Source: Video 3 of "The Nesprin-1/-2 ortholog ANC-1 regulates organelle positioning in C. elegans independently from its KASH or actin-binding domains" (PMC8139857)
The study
The authors ask how nuclei and other organelles are held in place in hyp7, the giant syncytium that makes up most of the adult worm's hypodermis. They compare wild type with mutants of LINC complexes, which link the nucleus to the cytoskeleton: the SUN protein UNC-84 in the inner nuclear membrane and the giant KASH protein ANC-1.

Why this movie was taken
It is the unc-84 case in a set of movies of the endoplasmic reticulum (ER) in different genotypes. The animal is a live young adult carrying the null mutation unc-84(n369). Green is GFP::KDEL, a single-copy ER marker expressed in hyp7. Single panel, spinning disc confocal, 100x objective. Images were taken every 0.25 s; the printed clock runs from 0 to 4.75 s, although the caption says 4 s. The file may repeat or blend frames. The animal can move or bend during filming. Scale bar 10 µm.

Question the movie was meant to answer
Without UNC-84, how is the ER arranged in hyp7, and do its parts keep their positions relative to one another over time?

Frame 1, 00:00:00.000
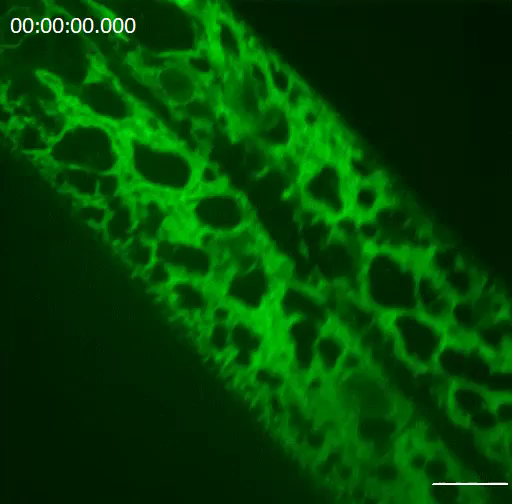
The hyp7 syncytium is a single giant cell with many nuclei, wrapped around most of the worm just beneath the cuticle. Its cytoplasm is sheared whenever the body bends, so its organelles need anchoring. Normally UNC-84 in the inner nuclear membrane binds ANC-1's KASH domain across the nuclear envelope, linking nuclei to the cytoskeleton. In earlier work, loss of ANC-1 also unmoored mitochondria, hinting that it acts beyond that bridge. This null animal tests whether the ER, which is continuous with the nuclear envelope, needs UNC-84 to stay organised and in place.

GFP::KDEL fills the ER lumen and shows an extensive, connected network, with dense sheet-like areas joined by thinner strands. The ER wraps around many unlabelled compartments up to several micrometres across, probably lipid droplets or other large vesicles. One rounder body with a labelled rim and a faint interior may be a nucleus outlined by its envelope. Across the ER-poor strip, a smooth, hazy round body about 6 µm wide could be a second nucleus. The strip running along the body is probably the seam, and the short, comb-like ER at the flank may lie where hyp7 thins over muscle.

So the ER has not collapsed or broken into scattered pieces without UNC-84. Whether its parts hold their relative positions needs later frames.

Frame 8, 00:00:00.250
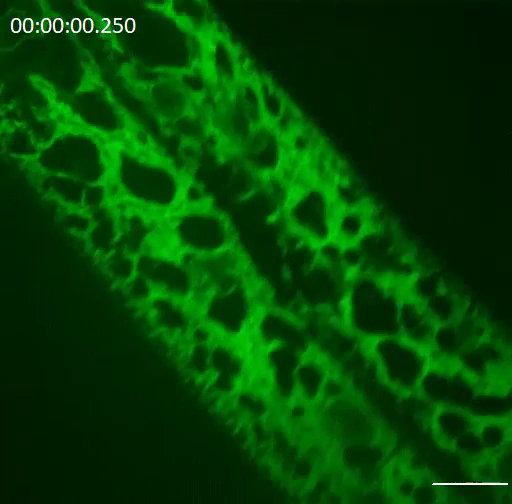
The animal has moved, and the hyp7 ER has moved with it as a connected network. Over a quarter of a second the labelled tissue shifts mainly sideways, by about 2 µm at one end of the visible stretch and about 4 µm toward the other, so the body turns by roughly 2° and begins to bend as well as sliding. That is roughly 10 µm/s or more, much faster than typical motor-driven ER remodelling, so body-wall muscle contraction is the likely driver.

Despite the uneven displacement, the large ER-bounded compartments keep their shapes, order and neighbours on both sides of the seam. The ER bridges between them persist, and the probable nucleus stays in its ER pocket. Their spacings change by no more than about 2%, lengthening on one side of the seam and shortening along the opposite flank, as bending would do, with a slight focus change contributing.

So without UNC-84, the ER rides with the tissue through this movement. That suggests some anchorage independent of the SUN–KASH bridge, possibly through ANC-1 itself, though one brief displacement is a mild test.

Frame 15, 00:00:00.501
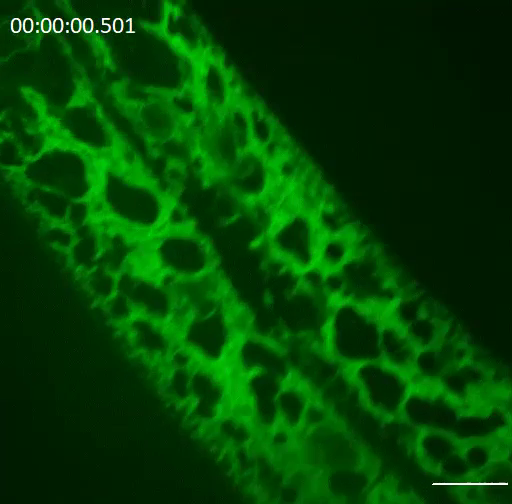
The worm's body is bending, and the hyp7 ER bends with it. The tissue swings about 2.6 to 4.3 µm, mostly sideways to the long axis, most near the middle of the visible stretch and less toward both ends. The flank on the probable nucleus's side goes from nearly straight to slightly concave, as expected if body-wall muscle on that side is shortening.

The network deforms almost like an elastic solid. Distances between the large ER-bounded compartments shorten by up to about 2% along the flank becoming concave and lengthen by 1 to 2% across the seam, on the outer side of the bend. Fine parts, such as the short ER strand at the edge of one compartment and the small pieces near the seam, keep their places, and the probable nucleus keeps its neighbours. A few deeper-looking compartments become clearer, probably through a small focus change.

A poorly anchored ER would be expected to slip or shear between neighbours as the body deformed. None is apparent, which strengthens the case that UNC-84 is dispensable for holding the ER in place. The frames cannot show what does anchor it; ANC-1 remains the candidate.

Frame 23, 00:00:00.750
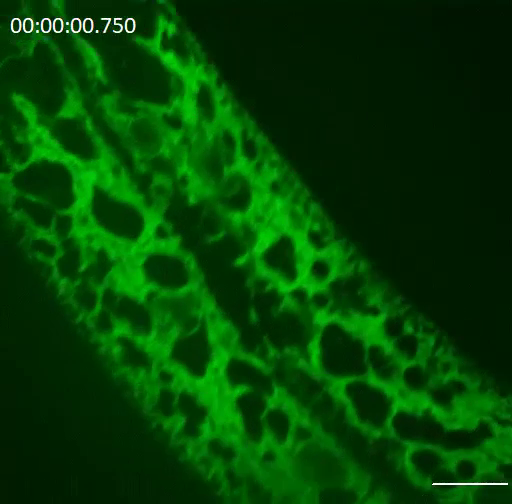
The worm's body goes on bending as it swings sideways again, and the hyp7 ER deforms with it as one connected sheet. The tissue shifts about 2 to 3 µm, less at one end of the visible stretch than near the middle, and the flank beside the probable nucleus becomes more concave, turning through about 14° along its visible length compared with 8° a quarter-second earlier. Muscle shortening on that side is the likely cause, and it is this change of shape, rather than the displacement, that strains the cytoplasm.

Within that bend, the large ER-bounded compartments change their spacing by no more than about 2%, including across the presumed seam, and the probable nucleus stays in its ER pocket. The exceptions are small: the strand at the edge of one compartment now looks longer and more curved, and borders a hazy area, and a small ER piece beside the seam looks thinner. A slight focus change or local ER-tubule motion could explain either, and neither disturbs the surrounding network.

The unc-84 null ER thus still shows no drift relative to its neighbours, consistent with anchorage that does not need UNC-84.

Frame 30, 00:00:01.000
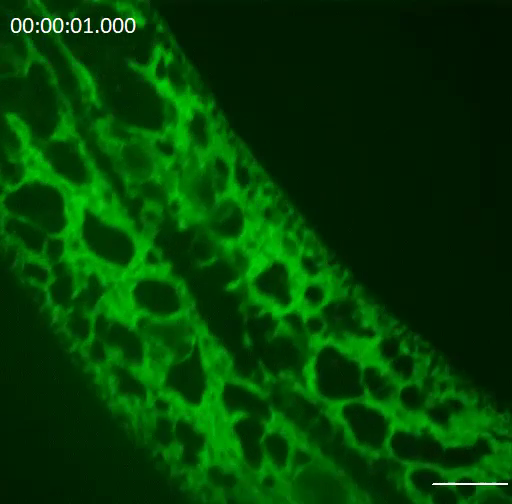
The body swings farther in this quarter-second than in the last while it continues to bend, and the hyp7 ER again travels with it. The tissue moves about 3 to 4 µm, sliding along the body axis as well as sideways, and the flank beside the probable nucleus is now clearly concave, turning through about 20° along its visible length. The bend has built up over the whole first second, probably through sustained shortening of body-wall muscle on that side.

In this step the spacings of the large ER-bounded compartments change by only about 1 to 2%. Those changes add up: since the start, some distances on the outer side of the bend have grown by up to about 8%, while those along the concave flank have shrunk by about 4 to 6%. That graded pattern is what a bending tissue should produce, not random slippage. The probable nucleus stays in its pocket. The curved strand has not detached; it now outlines part of a hazy body, so its earlier lengthening was probably this body's rim coming into focus.

The unc-84 null ER thus deforms smoothly with a clear bend and shows no obvious internal slippage.

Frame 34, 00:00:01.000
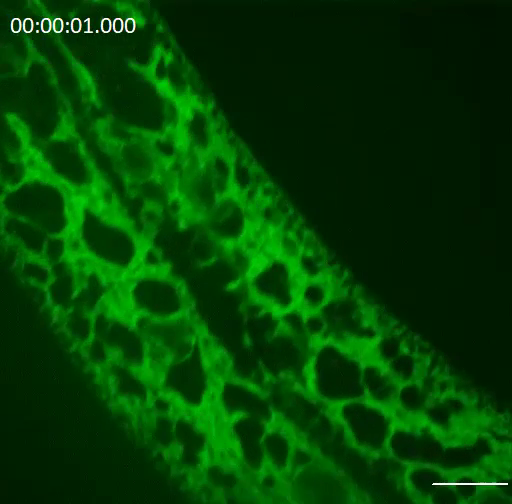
No biological time passes here: the clock still reads 1.000 s and the ER pattern is the same down to its finest strands, so this is the same exposure of the unc-84 null animal shown again. The hyp7 ER's apparent stillness is therefore not a pause in the worm's movement, and it adds no evidence for or against anchorage. The case still rests on the four displacements up to 1.000 s, in which the network travelled with the moving body without obvious internal slippage.

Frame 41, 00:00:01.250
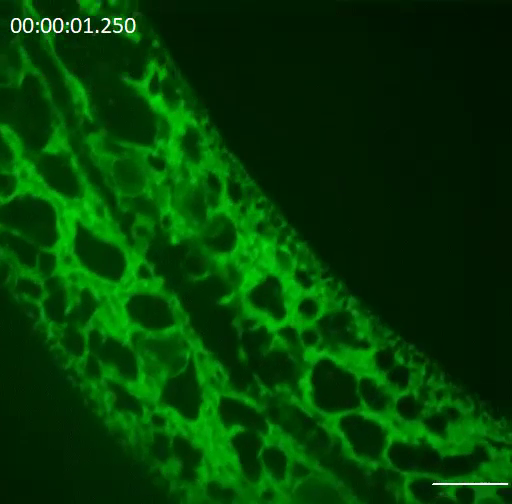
The worm's body is still swinging, but less far, and the hyp7 ER follows it without visible slippage. The tissue moves about 2 µm, mostly sideways, falling to about 1.5 µm toward the end of the stretch where the flank is more oblique. This gradient indicates a slight rotation and a little further bending, again probably muscle-driven, so the added strain on the cytoplasm is mild.

Spacings between the large ER-bounded compartments change by only about 1 to 2%, within and across the presumed seam. The small ER ring near the seam also persists.

The probable nucleus now has a crisper, rounder ER-labelled rim, most likely through a small focus change, which strengthens its identification. Across the seam, the curved strand is now seen as part of a thin rim around a hazy body 6 to 7 µm wide, possibly a second nucleus. In earlier work, unc-84 nulls showed hyp7 nuclear anchorage defects, yet the probable nucleus keeps the same ER neighbours. Over about a second it has moved with its surroundings, though a single nucleus says little about slower drift or clustering.

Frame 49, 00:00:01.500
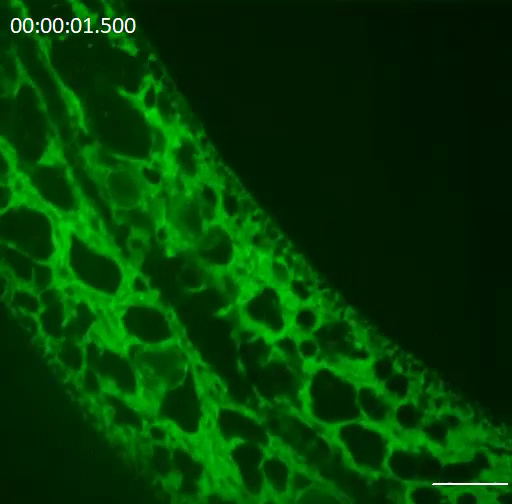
The worm's body moves again, and the unc-84 null hyp7 ER keeps pace with it. The tissue moves nearly 2 µm near the probable nucleus but only about 1.3 µm toward the more oblique end of the flank, mostly sideways with some sliding along the body axis. This again fits a small muscle-driven rotation, as the bend nears completion.

Spacings between the large ER-bounded compartments change by about 1% or less, within and across the presumed seam. Even the thin, straight ER strand beside the probable nucleus keeps its place, and the nucleus still sits beside the same small compartments. Its faint interior signal is probably ER above or below it, since GFP::KDEL should be in the ER and nuclear envelope lumen, not the nucleoplasm.

Six displacements in 1.5 s have produced no obvious slippage, although together they have bent this stretch enough to lengthen some ER spacings on the outer side by about 12% and shorten those along the concave flank by 5 to 7%. Tethering without UNC-84 would explain why neighbours still hold, but crowded, viscous cytoplasm could also carry the network along with its surroundings over so short a time.

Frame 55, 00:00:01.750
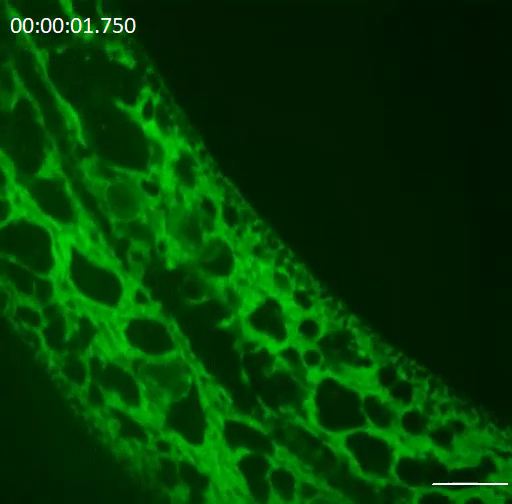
The worm is now sliding more along its own length than sideways, and the unc-84 null hyp7 ER slides with it. The tissue moves about 1.6 to 1.8 µm near the probable nucleus and the seam beside it, but about 1.3 µm toward the more oblique end of the flank. The visible stretch turns by about a degree, as if the body were advancing along the curve it has just formed, probably driven by its muscles.

A loosely held ER might shear along the worm's long axis, where the syncytium is continuous and offers few barriers, yet spacings between the large ER-bounded compartments still change by only about 1% or less, within and across the presumed seam. The probable nucleus, its thin ER strand and the small compartment beside it remain together.

This extends the evidence to lengthwise movement. Without a marked cuticle or muscle, however, the frames show that the ER's parts stay in register, not what they are anchored to.

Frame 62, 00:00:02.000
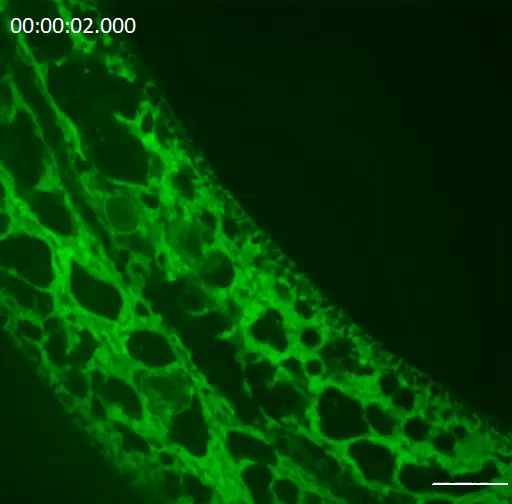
The unc-84 null animal keeps gliding the same way, and the hyp7 ER still moves as one piece. The tissue shifts about 1.7 to 1.9 µm near the probable nucleus and 1.2 to 1.4 µm toward the more oblique end of the flank, both lengthwise and sideways. The stretch turns by another degree or so, as expected if muscle-driven movement is carrying a gentle curve along. Spacings between the large ER-bounded compartments again change by no more than about 2%, including across the presumed seam.

The probable nucleus now shows a thin, nearly circular rim, sharper than a quarter-second ago, fitting a focal plane nearer its middle rather than envelope remodelling. It is about 4 to 5 µm across and looks round rather than stretched, with its straight ER strand and small compartment still alongside. Thus neither the nucleus nor the ER visibly slips in this step, although repeated small movements in one direction cannot exclude slower drift or slippage under stronger bending.

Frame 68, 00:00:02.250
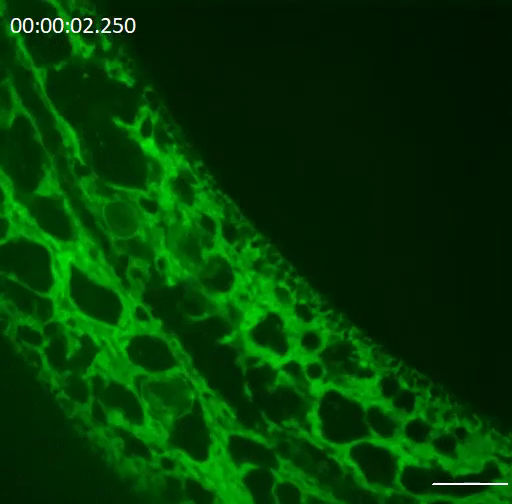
The worm's movement is dying down, and the unc-84 null hyp7 ER slows with it. The tissue now shifts only about 0.6 to 0.7 µm near the probable nucleus and roughly 0.4 to 0.5 µm toward the more oblique end of the flank, about a third of the previous step, with a turn of perhaps half a degree. The body-wall muscles are probably between strokes.

Slowing gives a different test. If parts of the ER had been dragged out of place relative to the tissue, they might creep or spring back once the body eased. Instead, spacings between the large ER-bounded compartments stay within about 1%, including across the presumed seam, and the probable nucleus keeps its round rim, straight ER strand and neighbouring compartment. The body is still bent, so the lengthening on its outer side and shortening on its concave flank also remain, as they should if the ER simply follows tissue shape.

So no relaxation separate from the body is apparent in this quarter-second, although slower recovery would be missed. With so little new strain, this step barely tests anchorage itself.

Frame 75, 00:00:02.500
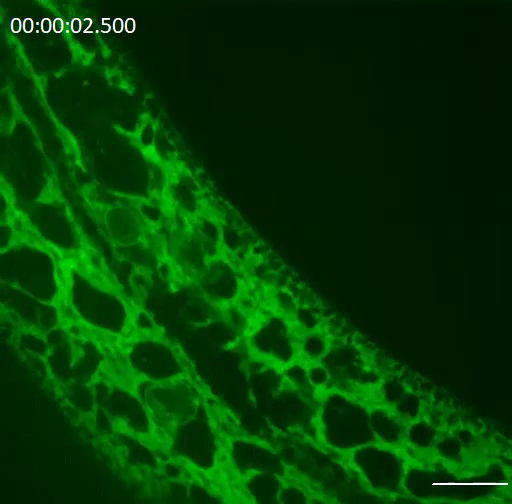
The worm's movement picks up again, so the previous slowing was only a lull, and the unc-84 null hyp7 ER moves with it in register. The tissue shifts about 1 µm near the probable nucleus and the neighbouring seam, and 0.8 µm toward the more oblique end of the flank. The motion roughly follows the body's local axis, turning the stretch by less than a degree, as if muscle activity elsewhere were sliding the worm along its own curve.

Inertia is negligible at this scale, so speeding up does not itself test anchorage; only deformation of the syncytium, and any cytoplasmic flow it drives, would. Here both are slight, and spacings between the large ER-bounded compartments stay within about 1%, including across the presumed seam. The probable nucleus stays beside its straight ER strand and small compartment. Across the seam, the larger, angular body with a thin rim and hazy interior also keeps its neighbours; it could be a second nucleus or a compartment partly overlain by ER.

The step therefore adds continuity rather than a strong test.

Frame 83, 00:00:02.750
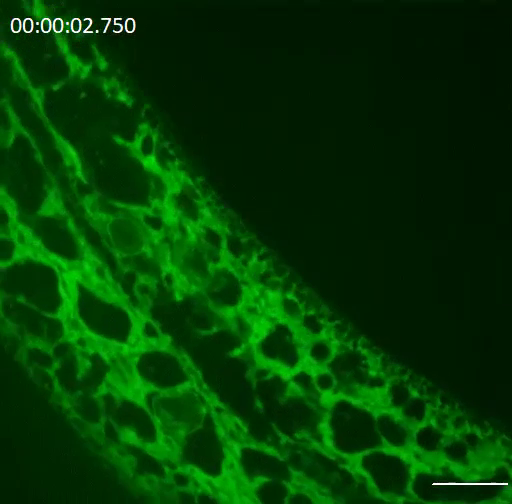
The worm is sliding faster along its own curve, and the unc-84 null hyp7 ER keeps pace, moving about 1.4 µm near the probable nucleus compared with 1 µm in the last step. Across the seam, on the outer side of the bend, the ER moves nearly 2 µm, while toward the more oblique end of the flank it moves about 1.1 to 1.2 µm.

That difference could look like the two sides of hyp7 shearing past each other. However, the whole stretch turns by a degree or slightly more, and a curved body advancing around its bend must carry its outer side farther. Spacings between the large ER-bounded compartments change by no more than about 1 to 2%, including across the presumed seam, so rotation explains most of the difference.

The probable nucleus, its straight ER strand and its small neighbour stay together. The nuclear rim looks slightly less even, probably from a small focus change. The ER therefore still moves in register, although a nearly rigid slide strains it little.

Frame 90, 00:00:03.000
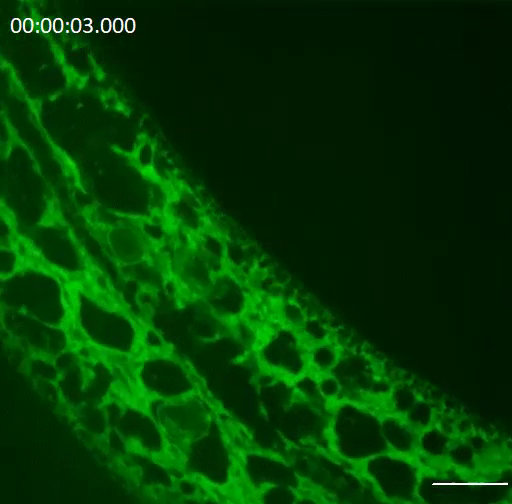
The worm is still sliding along its own curve, slightly slower than before, and the unc-84 null hyp7 ER moves with it. The tissue shifts about 1.2 µm near the probable nucleus, 1.3 to 1.4 µm across the seam, and roughly 0.9 to 1.2 µm toward the more oblique end of the flank. Its direction follows the local body axis and the stretch turns by a degree or so, as expected for a curved body advancing through muscle action.

Shear between the two sides of the presumed seam should shift their neighbours out of register, but spacings between the large ER-bounded compartments change by only about 1%. That supports rotation as the explanation for the previous step's uneven movement.

The probable nucleus stays with its straight strand and small neighbour. Across the seam, a fine strand beside a large compartment looks fainter along its length while its tip remains in place. A small focus change probably explains this, although local tubule thinning is possible. The surrounding network shows no lag.

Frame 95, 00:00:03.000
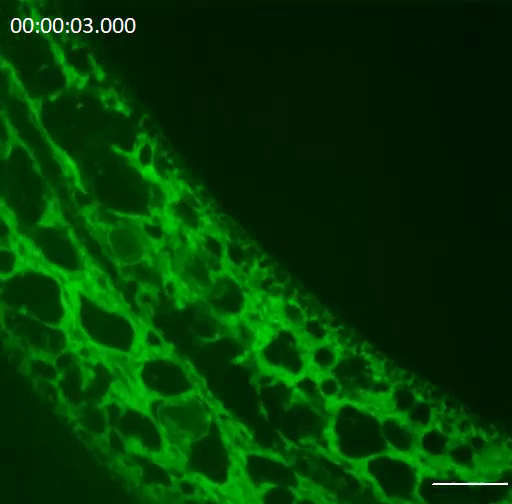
The unc-84 null animal has not advanced in biological time: the clock still reads 3.000 s and the hyp7 ER is unchanged down to its finest strands, so this is the same exposure shown again. The stillness is not a pause in the worm's sliding, and it says nothing new about whether the ER is anchored.

Nor can it settle whether the faint strand across the seam thinned or merely left focus, which needs a later exposure. The evidence remains the twelve displacements up to 3.000 s, through which the ER, the large compartments and the probable nucleus kept their neighbours without obvious slippage. Each step strained the tissue only slightly, but the early ones added up to a clear bend.

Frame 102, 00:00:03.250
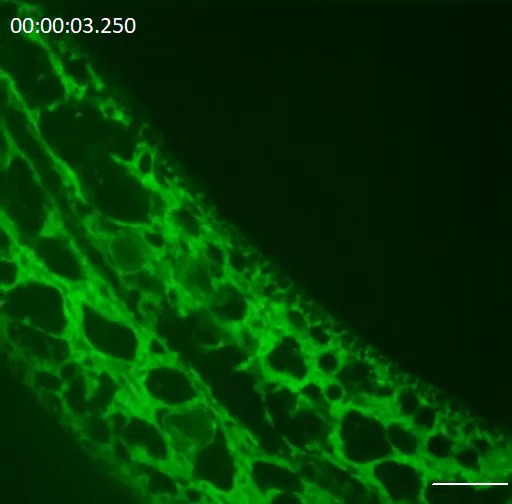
The worm keeps sliding along its own curve at almost the same pace, and the unc-84 null hyp7 ER goes with it. The tissue shifts about 1.2 µm near the probable nucleus, 1.2 to 1.4 µm across the seam and about 0.9 to 1.0 µm toward the more oblique end of the flank, while the stretch turns by about another degree. Spacings between the large ER-bounded compartments change by about 1% or less, so the uneven movement again fits rotation.

The fine strand across the seam still joins the ER at its base and keeps its tip, with no further fading. It has therefore not broken or retracted, which favours a focus change over progressive thinning. The probable nucleus and the larger hazy body across the seam keep their neighbours.

The body changes its curvature little in this step, so the syncytium is hardly deformed and little cytoplasmic flow should result. The ER's steadiness here is expected and adds only modestly to the case for anchorage.

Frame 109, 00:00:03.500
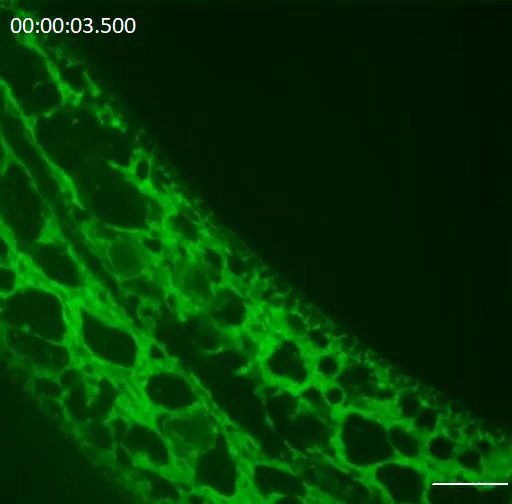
The worm's glide slows and turns partly sideways, and the unc-84 null hyp7 ER follows without visible slippage. The tissue shifts about 0.7 to 0.8 µm near the probable nucleus and across the seam, but only about 0.4 µm toward the more oblique end of the flank. The opposite end swings farthest, about 1 µm and largely across the body axis, so the stretch pivots by roughly a degree, probably as muscle activity changes along the body.

Spacings between the large ER-bounded compartments change by no more than about 1%, so nearly all of the uneven movement is rotation. Even where the swing is greatest, the ER strand projecting into its compartment keeps its shape and attachment. The probable nucleus stays with its straight strand and small neighbour.

The ER thus remains in register after the direction changes, but near-rigid rotation deforms the syncytium little, so this adds continuity rather than a strong test of anchorage.

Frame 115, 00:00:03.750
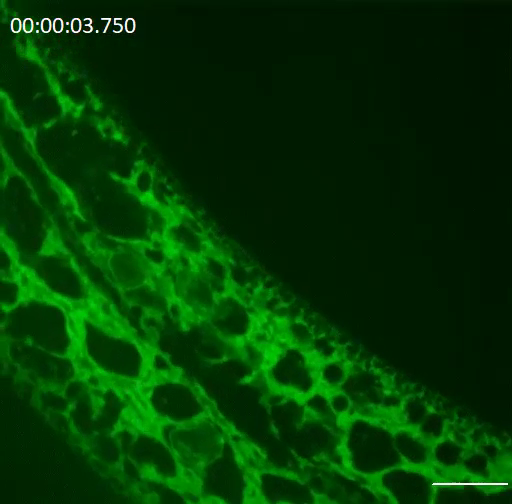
The worm's glide picks up again, and the unc-84 null hyp7 ER travels with it in register. The tissue shifts about 1.4 µm near the probable nucleus, nearly twice the previous step, and 1.6 to 1.8 µm across the seam. Toward the more oblique end of the flank it moves about 1.2 to 1.3 µm, mainly lengthwise, while the opposite end also swings sideways. The stretch therefore turns by about another degree, consistent with muscles advancing and bending the body together.

Spacings between the large ER-bounded compartments again change by only about 1% or less, including across the presumed seam. The fine strand across the seam keeps its base and tip, and the small hooked ER element beside the seam keeps its shape, so even thin ER travels without visible whipping or detachment. The probable nucleus stays in its pocket.

This persistence supports mechanical coupling of the ER to its surroundings without UNC-84, but the nearly rigid motion cannot distinguish ANC-1 tethering from crowding.

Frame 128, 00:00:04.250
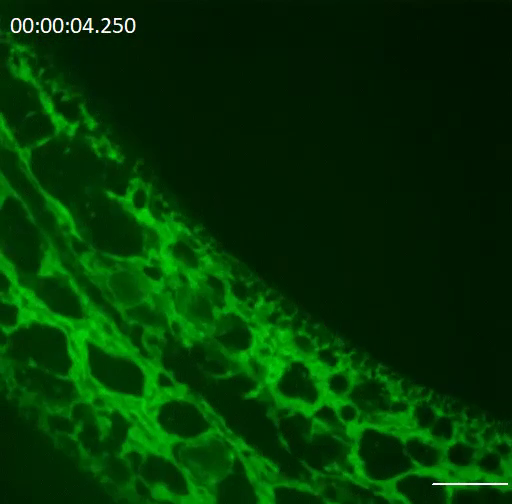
The worm is still moving and bending, and the unc-84 null hyp7 ER turns with the body as one network. Over this half second, two exposure intervals, the tissue moves about 2.3 µm near the probable nucleus, 2.5 to 3 µm across the seam and about 1.7 µm toward the more oblique end of the flank. The first interval is more sideways and the second more lengthwise, while the stretch rotates by roughly 3°. The flank therefore becomes a little more curved, probably through uneven muscle shortening.

That bend deforms hyp7 slightly more than the recent near-rigid steps, yet spacings between the large ER-bounded compartments stay within about 2 to 3%, including across the presumed seam. The probable nucleus keeps its strand and small neighbour; its rim blurs, probably through focus. The change in direction leaves no visible offset, so the ER's parts remain mechanically coupled without UNC-84, whatever the tether.

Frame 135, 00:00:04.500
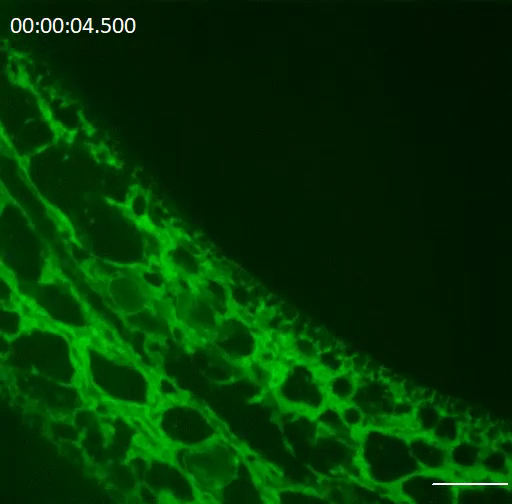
The worm's body slows but keeps turning, and the unc-84 null hyp7 ER turns with it without losing register. The tissue moves about 0.8 to 1 µm near the probable nucleus, 1 to 1.1 µm across the seam and only about 0.65 µm toward the more oblique end of the flank. That end slides mostly lengthwise while the opposite end swings sideways, so the stretch rotates by just under a degree, probably through uneven muscle shortening. Spacings between the large ER-bounded compartments stay within about 1%, including across the presumed seam.

The probable nucleus regains a thin, round rim beside the same small compartment. Such quick recovery supports a focus change as the cause of the earlier blur, rather than damage or remodelling of the envelope.

The preceding, slightly stronger bend has therefore left no visible offset in the ER. This is consistent with coupling that does not need UNC-84, though the strain here is again slight.

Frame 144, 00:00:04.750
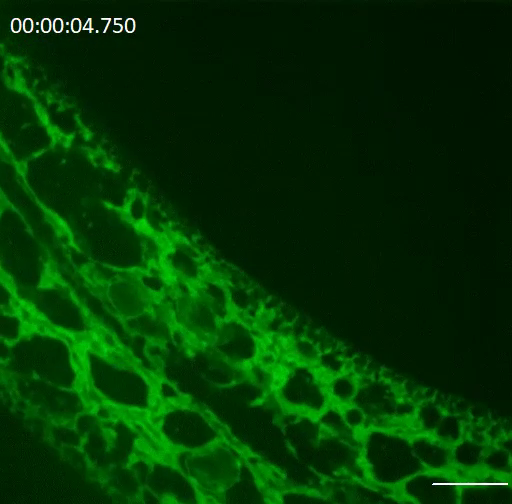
The worm's body is slowing and pivoting, and the unc-84 null hyp7 ER turns with it. The tissue shifts about 0.5 µm near the probable nucleus, about 0.3 µm toward the more oblique end of the flank and 0.6 to 0.7 µm at the opposite end, with a turn of nearly a degree. Spacings between the large ER-bounded compartments stay within about 1% in this step, including across the presumed seam, and the probable nucleus keeps its round rim and small neighbour.

Over the whole 4.75 s, the ER remains a connected network whose parts keep their order and neighbours while the body bends and then glides along its curve. Their distances do not stay constant: some on the outer side of the bend end up to about 16% longer and those along the concave flank about 5 to 8% shorter, a smooth change that follows tissue shape. UNC-84 therefore appears dispensable for holding the ER in register on this timescale. ANC-1 acting outside the nuclear envelope could explain that, but so could crowding or passive connection; separating them needs ANC-1 loss under comparable bending.

